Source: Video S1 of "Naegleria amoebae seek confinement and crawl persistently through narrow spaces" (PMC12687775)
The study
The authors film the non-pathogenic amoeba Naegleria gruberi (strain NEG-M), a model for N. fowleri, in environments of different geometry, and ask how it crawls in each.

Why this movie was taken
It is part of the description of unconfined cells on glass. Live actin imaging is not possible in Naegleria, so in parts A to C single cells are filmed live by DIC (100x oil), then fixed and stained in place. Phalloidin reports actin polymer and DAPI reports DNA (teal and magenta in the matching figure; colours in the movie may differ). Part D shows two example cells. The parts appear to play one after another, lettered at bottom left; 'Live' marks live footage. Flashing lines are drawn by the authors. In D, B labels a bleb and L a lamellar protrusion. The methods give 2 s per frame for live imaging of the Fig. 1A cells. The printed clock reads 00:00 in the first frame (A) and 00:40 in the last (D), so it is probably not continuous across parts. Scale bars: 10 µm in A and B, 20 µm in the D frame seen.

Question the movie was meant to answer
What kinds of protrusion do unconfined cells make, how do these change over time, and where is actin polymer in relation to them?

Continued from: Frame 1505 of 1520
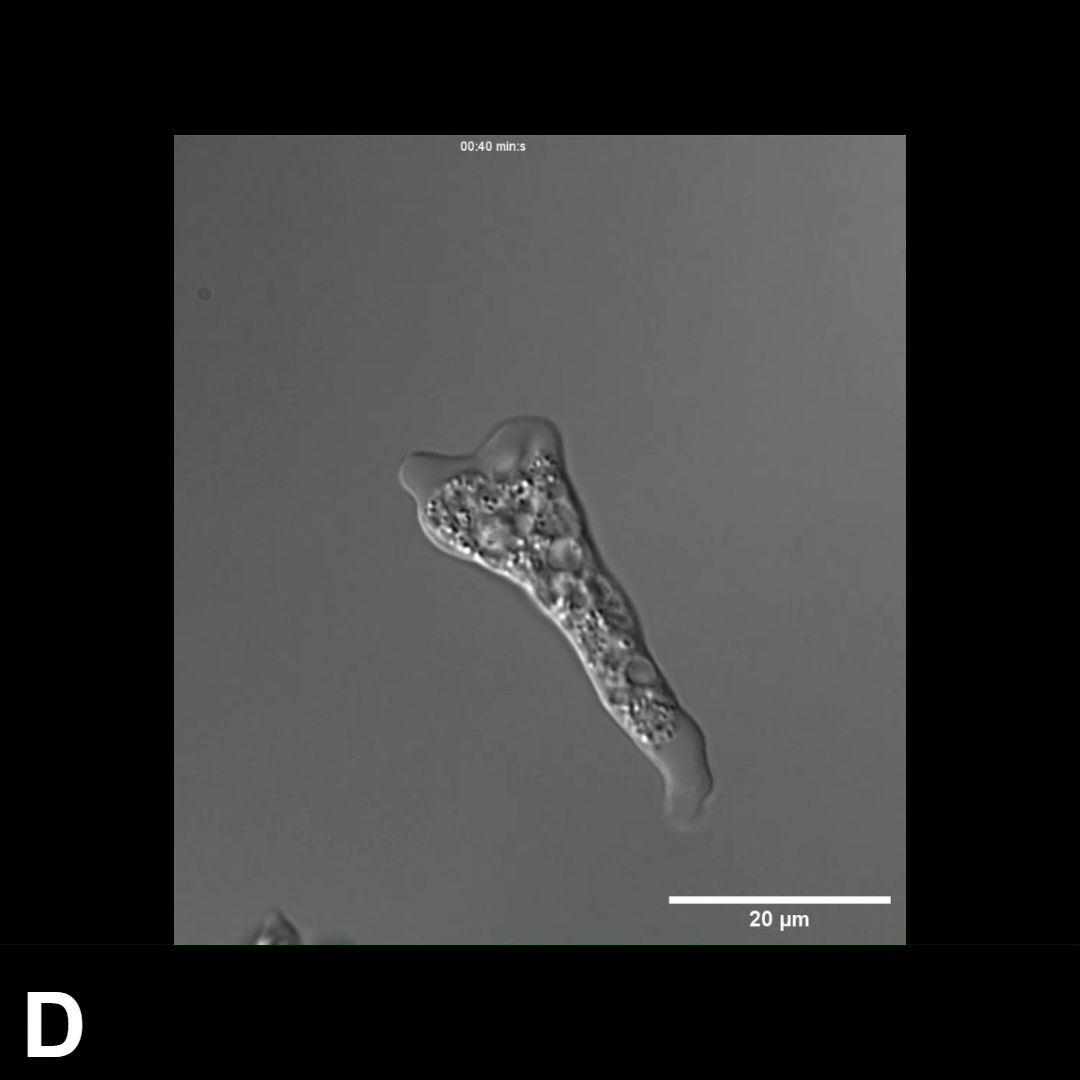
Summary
Unconfined *Naegleria* crawls by pushing out several protrusions, filling some with cytoplasm and withdrawing others. Cell A starts with competing arms, loses its first rear by 12 s and its lower lobe by 30 s, then collapses its right front by 54 s, leaving one axis and probable retraction fibres. Its "Fixed" label starts at 01:00. Cell B travels about 30 µm in 40 s while replacing clear lobes. Cell C drains an arm, which retracts about 13 µm between 14 and 18 s while the front turns away. In D, the fourth cell extends blebs and a lamella side by side over 20 s; the fifth pulls in its side arm by 24 s, absorbs the remaining knob by 30 s, and twice turns blebs into a lamella, by 14 s and by 30 s.

Actin assembly probably drives the sheets, while cortical contraction raises pressure for blebs and pulls in rears. *Naegleria* Myosin 2 can contract actin networks, but its role in crawling is untested (PMC12139777). Granules often follow into clear protrusions. Neither contraction nor pressure was measured here.

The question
The movie answers partly. The cells make thin, angular lamellae and smooth, rounded blebs, sometimes in one front, and both turn over within seconds (live D, frames 1189–1505). A bleb can become a lamella, and a lamella can break up into rounded lobes again. Actin polymer is dense in cell A's leading sheet, about three times the body signal (frame 273), and in most of cell B's protrusions, with outward-bowed arcs at two bases (frames 545, 633). In cell C, actin fills the low front sheet, while blebs and arcs lie near the top (frames 965, 1037). Actin's location is therefore clear, but its dynamics are not: staining gives one moment, fixation altered shapes, and D, the clearest live record, has no stain. In *Dictyostelium*, blebs leave the old cortex behind as an actin scar (PMC5532237), but calling these arcs old bleb cortex remains an inference.

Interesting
1. Side arms lose their granules before collapsing: cell C by 14 s, the fifth cell by 20 s. Emptying may commit an arm to retraction. I am moderately sure of the order, but clear zones also mark fronts, and the fifth cell's emptied lower end is still extended at 40 s. Faster granule tracking, with adhesion imaged by interference reflection, would test whether emptying predicts collapse.

2. Retraction coincides with swelling elsewhere, in the fourth cell (2–6 s) and the fifth (20–24 s). Retraction could pressurise the front. Two coincidences make this tentative, and there is a simpler reading: cell C's footprint changes by only about 5% while its arm collapses, so displaced cytoplasm must reappear somewhere whatever the pressure. Correlating many events, then altering myosin activity or osmolarity, would test it.

3. Actin rings lie inside fixed cells B and C. They may coat forming or recently internalised endocytic vacuoles, linking feeding and crawling through shared actin. My confidence is low, since contractile vacuoles or folds could look similar. Pulsing live cells with fluorescent dextran before phalloidin staining would show whether the rings enclose fresh uptake.

